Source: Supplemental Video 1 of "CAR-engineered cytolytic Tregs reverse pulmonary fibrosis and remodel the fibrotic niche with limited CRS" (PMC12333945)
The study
The authors put a chimeric antigen receptor (CAR) against the fibroblast surface protein FAP1 into mouse CD8+CD25+ regulatory T cells, together with FoxP3, and test how these cells ("CAR-cTregs") act on activated lung fibroblasts in culture and in a mouse model of lung fibrosis.

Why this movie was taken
It is part of the in vitro tests of the engineered cells. Primary mouse lung fibroblasts expressing GFP (green), described as activated fibroblasts (aFibs; elsewhere in the paper made with TGF-β1), are cultured with CAR-cTregs labelled with the membrane dye DiD (red), at 1 fibroblast to 5 T cells. Single panel, high-content imaging system, 63× lens. The legend gives 6 h of imaging; no clock is printed and the frame interval is not stated. Scale bar 50 µm. The white arrow was added by the authors; the legend says it marks a GFP-expressing fibroblast. A companion movie shows T cells without the CAR.

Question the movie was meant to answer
How do the red T cells and green fibroblasts behave towards each other, and does the state of the fibroblasts change over time?

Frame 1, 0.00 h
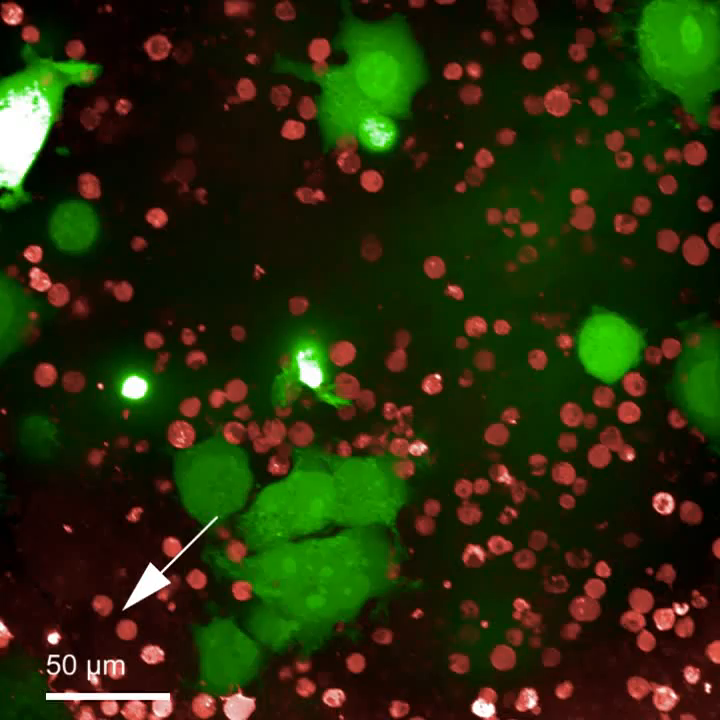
Two cell types share this dish. Activated lung fibroblasts, which in scarring lung contract and lay down collagen, carry the surface protein FAP1. The CAR-cTregs carry a receptor meant to bind it. CAR binding normally triggers T-cell signalling at a tight contact. A CD8 cell could then kill with perforin and granzymes, while the FoxP3 programme could favour suppression, so the test is whether fibroblasts are ignored, calmed or destroyed. GFP fills the fibroblast interior and reports cell shape and membrane integrity, not activation itself; DiD marks T-cell membranes.

At the start the fibroblasts are mixed in state. Several are broad and flat with visible nuclei and fine edge protrusions, including a group pressed together, so they are attached and intact. Others are rounded, and a few are compact and intensely GFP-bright, perhaps poorly attached, stressed or simply high expressers. With no earlier frame, the T cells cannot be blamed for this.

The CAR-cTregs are mostly round, about 10 µm across, and scattered between fibroblasts. Some gather along the edge of the fibroblast group and beside a compact bright cell, but proximity alone does not show CAR engagement. No distinct GFP-positive fibroblast is visible at the arrow tip yet, only T cells nearby.

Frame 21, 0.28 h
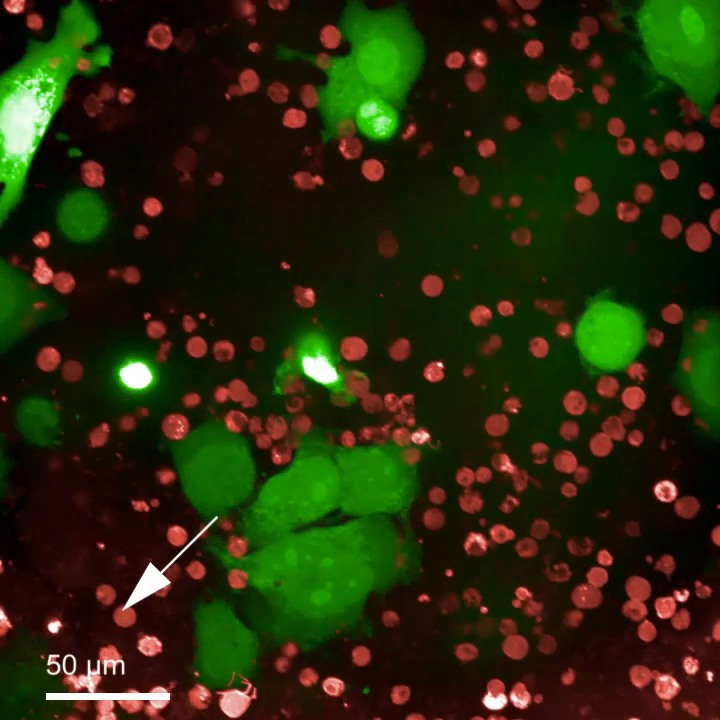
The fibroblasts are still remodelling their shape but show no collective injury response to the CAR-cTregs. The very bright fibroblast at the upper left has the clearest change: it has lengthened, pushing out a broad process, and its GFP is less intense. It has probably flattened, leaving less cytoplasm in the light path; a focus change or some GFP loss could contribute, but its outline stays continuous.

The pressed-together fibroblasts remain spread, keep their nuclei and hold their GFP. Their edge protrusions shift modestly, as in living adherent cells. The compact bright cell in the centre has drawn in its short process with T cells beside it, so contraction or early damage is possible, but it was already abnormal at the start.

Most CAR-cTregs stay round and keep their neighbours, apart from a shared stage drift. One at the lower edge now trails thin DiD-positive membrane strands. All this arrives in one step near 0.14 h between repeated images, so speeds cannot be judged. Below and left of the arrow tip, a very faint fibroblast has spread a few micrometres toward the arrow; its low GFP makes it easy to miss.

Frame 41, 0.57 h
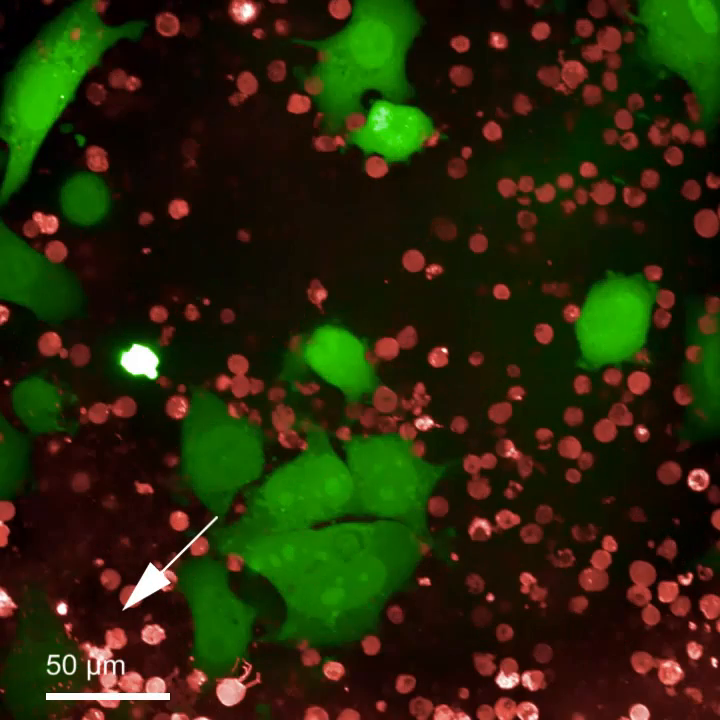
The fibroblasts are mostly attaching and spreading, not collapsing, despite the CAR-cTregs around them. The compact bright cell in the centre is now a smooth, larger oval with evenly distributed, weaker GFP, so the contraction or early damage I suggested looks unlikely. The rounded fibroblast at the top has become polygonal, and the one on the right has pulled out corners. Such changes fit new adhesions and actin-driven protrusion. The fibroblast group stays intact, with more pointed edges, as if tension is pulling on its anchor points. Focus jumped to a higher plane and back, so only the matching planes are compared.

The isolated, very bright cell at the left has grown lobed instead of spreading. Blebbing of a stressed cell is plausible, but no T cell clearly grips it.

The faint fibroblast near the arrow is spreading too: its top has advanced toward the arrow tip. Intensely DiD-positive bodies, one round and one irregular like a damaged T cell, lie against its margin facing the arrow. This is T-cell contact without visible injury, and contact alone cannot reveal CAR signalling.

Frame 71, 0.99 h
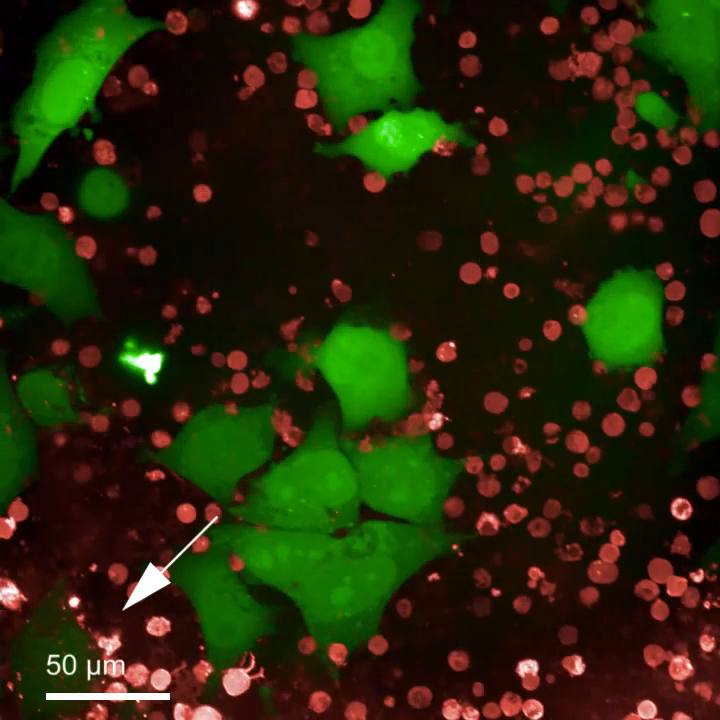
The fibroblasts keep spreading and pulling on their anchor points, with no sign that the CAR-cTregs are making them collapse. The compact bright cell near the top has stretched into a spindle with a tapered process at each end, even though T cells touch it. The central cell has broadened into a polygon and nearly closed the gap to the group, pressing into an area crowded with T cells. Within the group, the lowest fibroblast now has inward-curving edges between long, pointed corners. This suggests that actomyosin tension is balanced by adhesions at those corners, a healthy contractile state, although stress fibres are not labelled.

The isolated very bright cell is the exception: its lobes changed back and forth, and it now looks ragged, with small separate-looking pieces. This strengthens the case for blebbing or fragmentation, but it was abnormal from the start and no T cell clearly grips it.

A small, elongated GFP-positive body has appeared among T cells at the upper right, either a thin fibroblast part or a fragment. Most T cells remain round and barely migrate. The faint fibroblast near the arrow remains spread.

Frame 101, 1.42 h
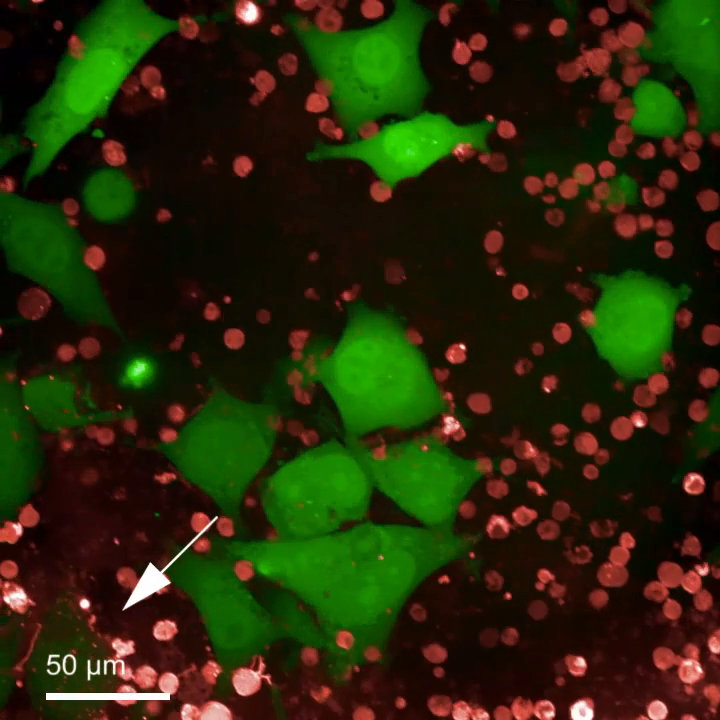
The fibroblasts are now diverging: most keep spreading, while one member of the group pulls in. That middle cell withdraws its upward process and broad base, becoming a compact oval with gaps around it. Actomyosin contraction after adhesion release would do this, and it could precede division, detachment or injury. It keeps its GFP, so its membrane is probably intact, and T cells do not visibly surround it.

The central fibroblast pushes out a ruffled upper edge, the right-hand one forms protrusive corners, and two at the left extend tapered processes. The small elongated body among T cells at the upper right has enlarged into a broad fibroblast, so it was not a fragment.

The isolated, very bright cell rounds up from two lobes, then abruptly loses most of its GFP signal. With neighbours unchanged, lysis is plausible, though its halo also fits leaving focus; no T cell clearly grips it. CAR-cTregs remain mostly round and nearly stationary, so killing by them is still not shown.

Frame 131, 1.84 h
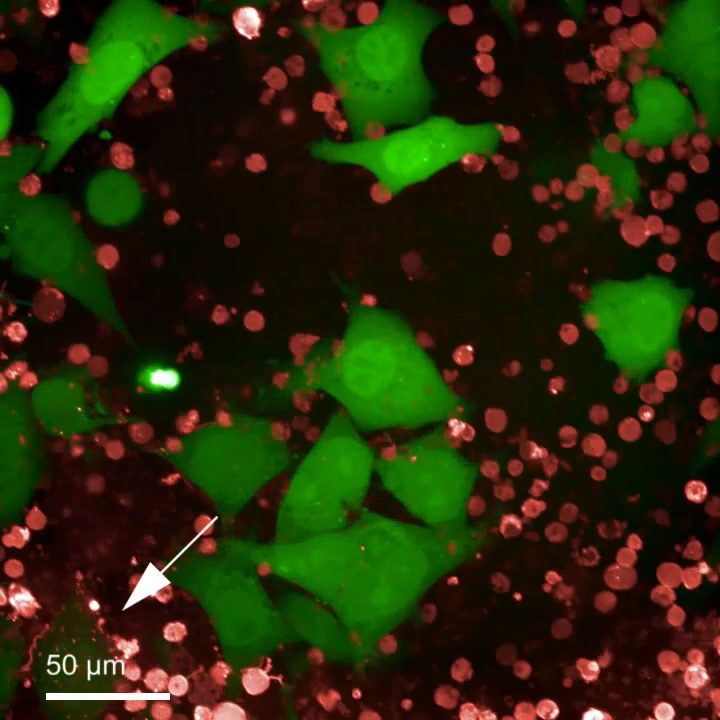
The middle fibroblast of the group has reversed its retraction, so that rounding was a temporary contraction rather than the start of detachment or death. It lengthens, sends a pointed end up toward the central fibroblast and keeps its GFP. Actin-driven protrusion with new adhesions would do this. The right-hand fibroblast sharpens its corners, and a small fibroblast among the T cells at the upper right enlarges, so T-cell crowding is not stopping spreading. A fainter fibroblast is also emerging from beneath the lowest member of the group.

The isolated, very bright cell fades almost completely, then returns as a cluster of beads and finally two intense lobes. I suggested lysis, but this recovery points to movement out of focus; it is probably a loosely attached, blebbing or fragmented cell that still holds GFP.

CAR-cTregs stay mostly round and in place. DiD-positive strands and specks line the faint fibroblast near the arrow, perhaps T-cell tethers or shed membrane, and the DiD-bright bodies still lie on its margin. Its broad outline persists and damage is not evident.

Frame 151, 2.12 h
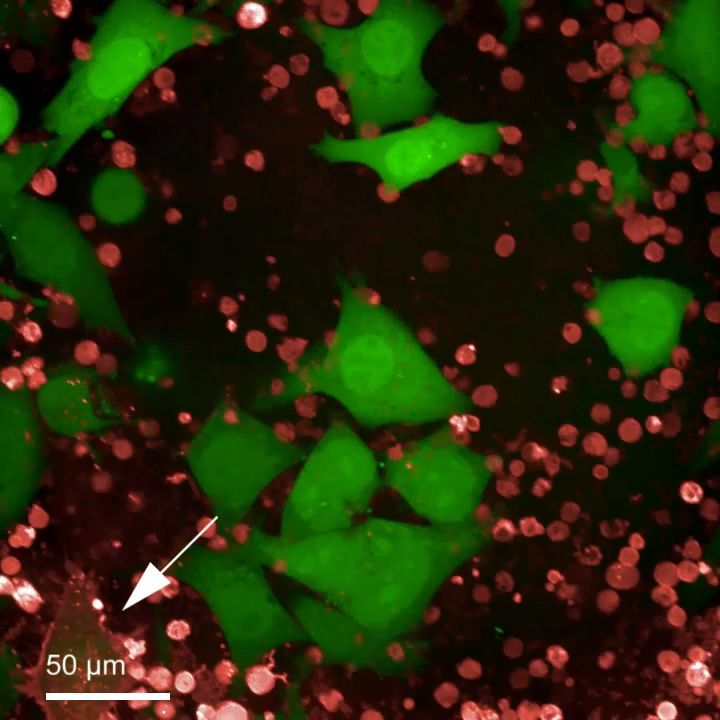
The fibroblast near the arrow changes abruptly. DiD, previously confined mainly to strands and specks, begins to rise at 2.00 h and then nearly doubles across the whole cell by the next image, about 8 minutes later. It outlines the body, ragged margin and fine side processes, as dye spread through the surface membrane would. In the same step its weak GFP falls by roughly a third, although the overlap with DiD makes that figure approximate. The spread shape persists.

DiD-bright T-cell bodies have lain on its margin since 0.57 h, so membrane transfer or fusion at these contacts is possible. Dye shed by damaged T cells could also coat it. Partial GFP loss makes a leaky, injured membrane plausible. The steady contact fits T-cell involvement, but CAR engagement and killing are not reported. A small fibroblast above already carries DiD specks yet is not stained overall, so a general rise in signal is unlikely.

The leftmost fibroblast of the group retracts its side corner into a diamond, but keeps its GFP. The isolated bright cell again becomes dim beads, fitting a loose, fragmented cell moving through focus. Most CAR-cTregs still barely migrate.

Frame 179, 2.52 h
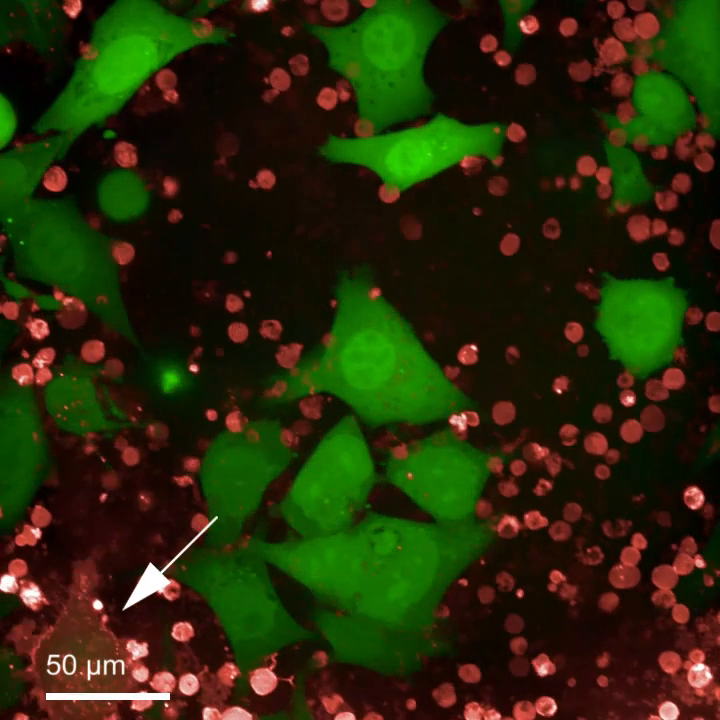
The fibroblasts have shifted from spreading toward local contraction, but they still hold their GFP, so mass killing by the CAR-cTregs is not evident. In the group, the leftmost fibroblast loses its pointed top and side corner and the middle one pulls in its base, opening gaps; the right-hand fibroblast trades broad corners for a short, spiky margin. Actomyosin pulling against adhesions that partly release would do this, as in the earlier reversible rounding. Beneath the lowest fibroblast, the fainter cell keeps emerging and sends a thin, DiD-speckled edge outward. A ring-like feature near the lowest fibroblast's upper edge, faintly present for over an hour, becomes sharper and fills with GFP; a fold or vacuole fits better than an engulfed T cell.

The fibroblast near the arrow stays outlined by DiD, now with a smoother, rounder edge and very faint GFP. Its dye has stopped rising quickly, so the staining was a single step that lasted, not a passing artefact. Retraction is plausible, but lysis is unproven. The isolated bright cell regains strong GFP, arguing against lysis.

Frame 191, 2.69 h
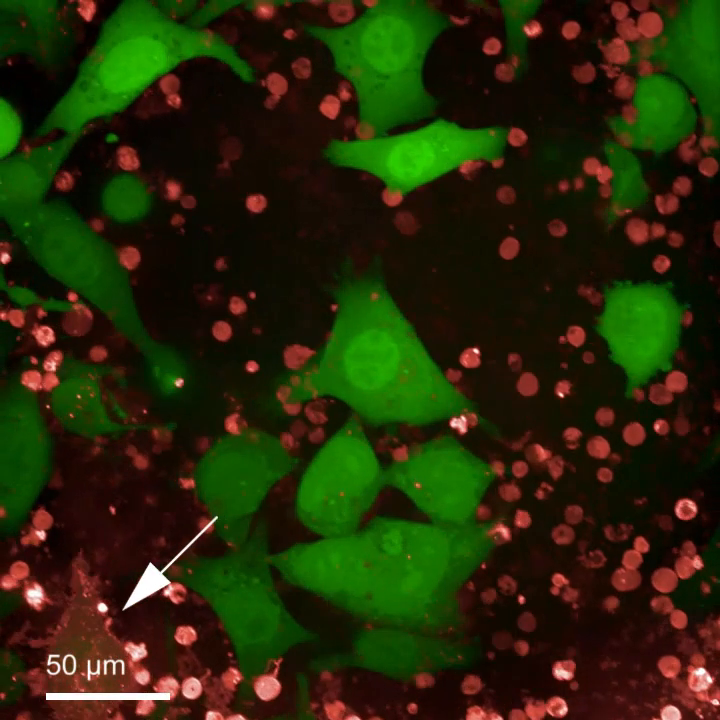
The fibroblasts are both contracting and probing their surroundings, and none of the well-labelled ones lose their GFP. The long fibroblast at the left narrows its body and stretches its tail until the tip meets the isolated bright cell, which has dimmed and become lobed. A small DiD-positive particle reaches that cell and then overlaps it. The fibroblast may be adhering to a dying cell, or starting to engulf it, as fibroblasts can; overlap at different heights is also possible. The particle is smaller than most CAR-cTregs, so it may be T-cell debris and is not evidence of a killing contact.

In the group, the middle fibroblast rounds its base. The gap opening beneath the lowest one separates it from the fainter fibroblast that had emerged there, whose own nucleus-bearing body is moving outward. This is one cell migrating away from another rather than one cell coming apart. Elsewhere the upper-left fibroblast extends a curved process, so contraction is not uniform.

The DiD-outlined fibroblast near the arrow narrows toward a pointed top, with ragged DiD-positive material beside it. Retraction now looks likelier, perhaps leaving membrane behind, but its faint GFP remains and death is unproven.

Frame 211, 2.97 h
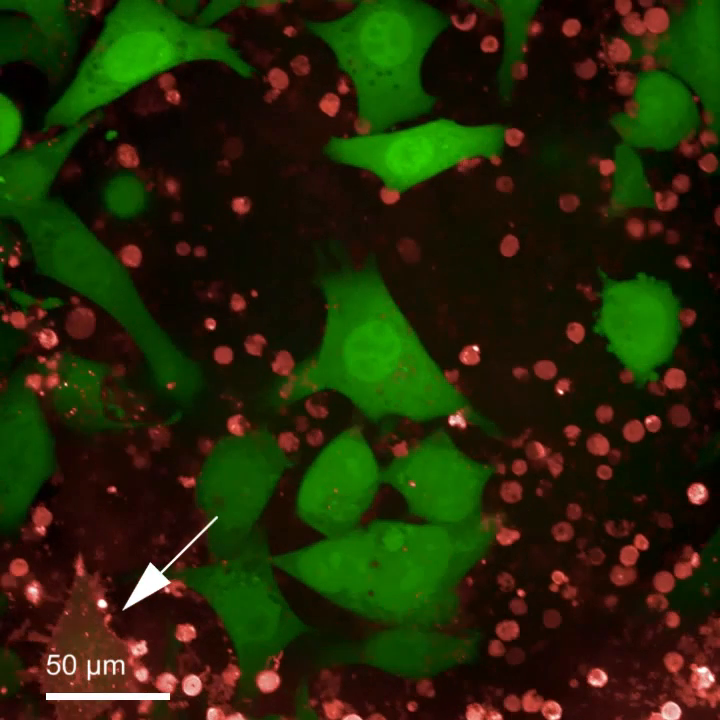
The fibroblasts are still trading adhesions at their edges, retracting in some places and extending in others, and none of the well-spread ones loses its GFP. The long fibroblast at the left swells its thin tail tip into a blunt foot, probably new protrusion and adhesion. The isolated bright cell there flares as lobes, then is no longer distinct, leaving a small DiD-positive particle. Engulfment is possible, but this cell has faded and returned before, so drifting out of focus or detaching fits too.

The right-hand fibroblast draws in its lower corner and its margin becomes knobbly, suggesting contraction with small blebs or retraction remnants; no T cell clearly grips it. The central fibroblast keeps sending thin projections from its upper edge.

At the right corner of the lowest fibroblast, a CAR-cTreg looks elongated and DiD overlaps faint GFP. This could be a contact or membrane transfer, but not visible killing. That fibroblast's ring-like inclusion now looks GFP-filled, which weakens the engulfed-cell idea. The DiD-outlined fibroblast near the arrow holds its shape, so its retraction has paused.

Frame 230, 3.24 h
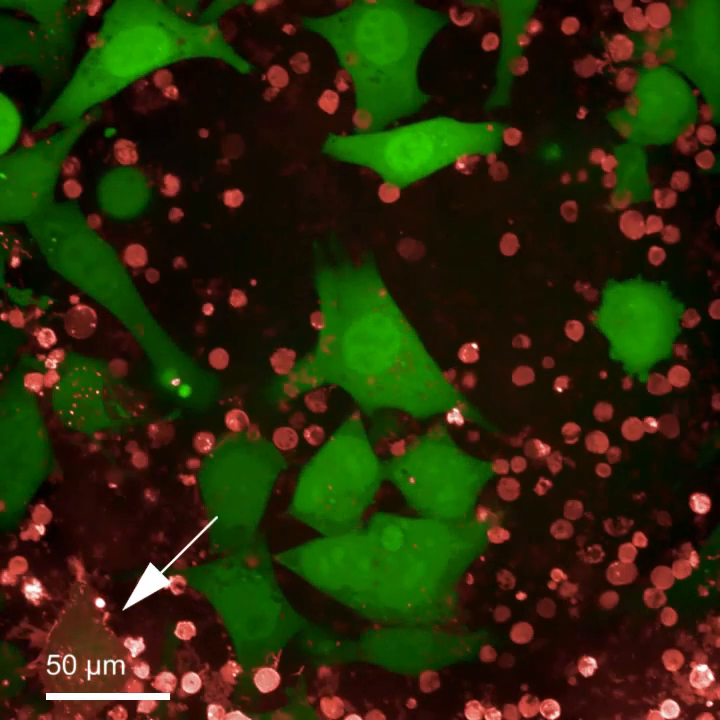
The long fibroblast at the left now seems to hold the remains of the isolated bright cell. Two compact, GFP-bright bodies and a DiD-positive particle lie within the outline of its broadened foot, so the bright cell had not detached, as I allowed earlier. Fibroblasts can engulf dying cells, and the pieces' small, rounded form fits uptake, but they could still be stuck on top. No T cell grips them.

The small fibroblast below, speckled for more than an hour, still carries bright DiD puncta across its body. These probably mark T-cell membrane taken into vesicles or adhering to its surface. Its GFP persists, so membrane uptake need not mean lysis.

The fibroblast near the arrow keeps its tall outline, ending in a narrow DiD-positive tip, so definite retraction is not established. In the group, the middle fibroblast extends pointed corners while the leftmost rounds its top. The right-hand one stays compact and spiky. Most CAR-cTregs remain round, and killing is still not shown.

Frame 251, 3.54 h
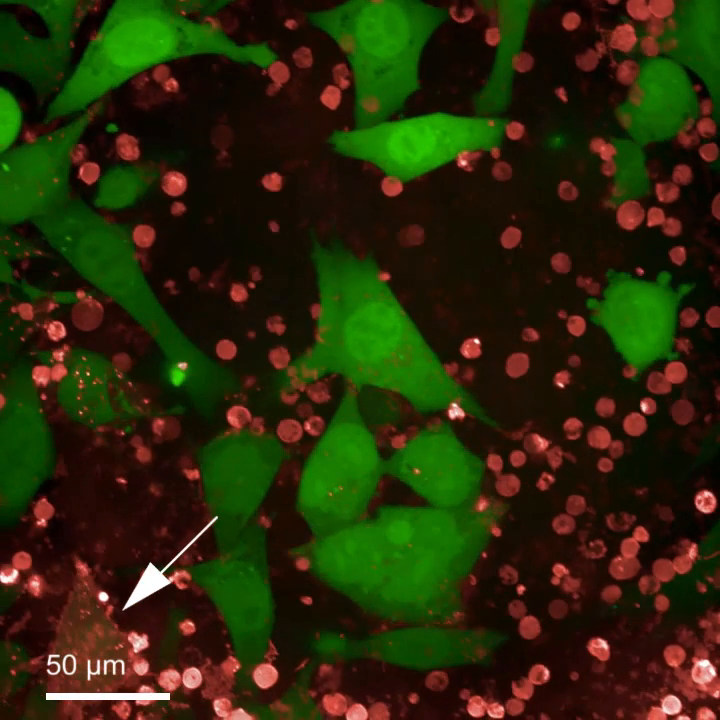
The fibroblasts are still contracting and re-spreading without losing their GFP. The round cell at the left, unspread for over three hours, flattens into an oval with a faint skirt late in the interval. This looks like new adhesion and protrusion, so it was viable despite nearby CAR-cTregs.

In the group, the lowest fibroblast withdraws its long left corner, leaving a small remnant, and its neighbour at the lower left narrows, while the middle one stretches its point toward the central fibroblast. Adhesions are probably releasing under actomyosin tension in some cells and forming in others. The right-hand fibroblast swaps its short spikes for rounded knobs around a smaller body. Blebbing fits their round form and quick turnover; retraction remnants or early injury are possible. A CAR-cTreg with a bright DiD cap shifts about 9 µm, roughly one cell diameter, to beside its lower tip and then backs off, so this was a brief visit rather than a stable grip.

The bright remains at the long fibroblast's foot blur, then return as one lobed body beside the DiD particle. They stay attached but shift in height, so uptake is less certain than I suggested. The fibroblast near the arrow keeps its DiD and faint GFP; lysis is still unproven.

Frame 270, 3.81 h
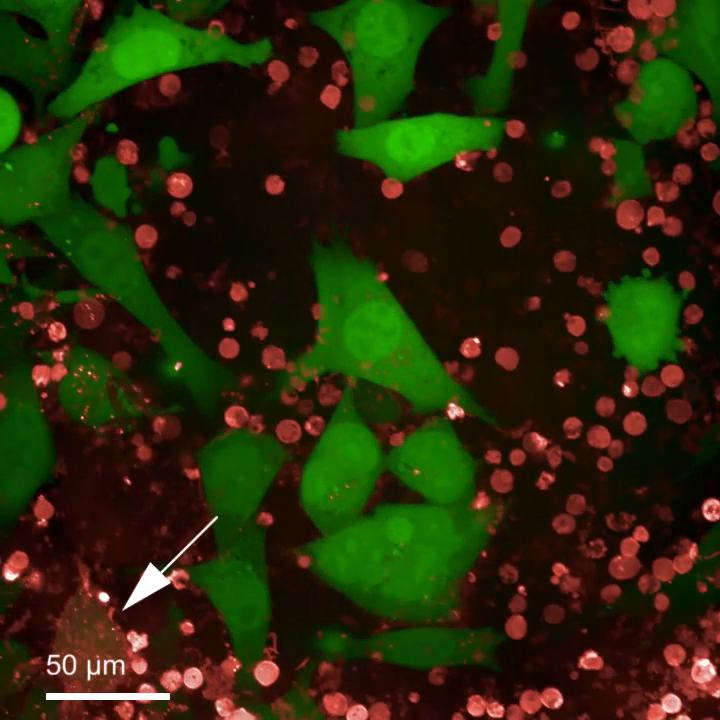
The fibroblasts keep remaking their edges while their bodies hold GFP, so this still looks like adhesion turnover rather than killing. The newly flattened cell at the left changes most. Its oval becomes a taller, angular body, and a separate-looking GFP patch appears where its faint skirt had reached. The skirt may have thickened into a second foothold joined by a sheet too thin to see; a pinched-off fragment is also possible, so my view that this cell is simply spreading is less secure.

The right-hand fibroblast replaces many of its rounded knobs with short spikes around a compact body, though some knobs remain. Such quick exchange fits reversible blebbing mixed with renewed protrusion, and weakens the early-injury reading. The lowest fibroblast re-forms a pointed left corner.

The bright remains at the long fibroblast's foot lose most of their GFP signal, leaving the DiD particle; degradation, leakage or focus could explain this. Near the arrow, the DiD-coated fibroblast now clearly retracts: its GFP-filled top draws down and rounds off, leaving a DiD-positive strand above. Pulling in this way usually needs a working cytoskeleton, so the cell was probably not simply lysed when the dye arrived. Most CAR-cTregs stay in place.

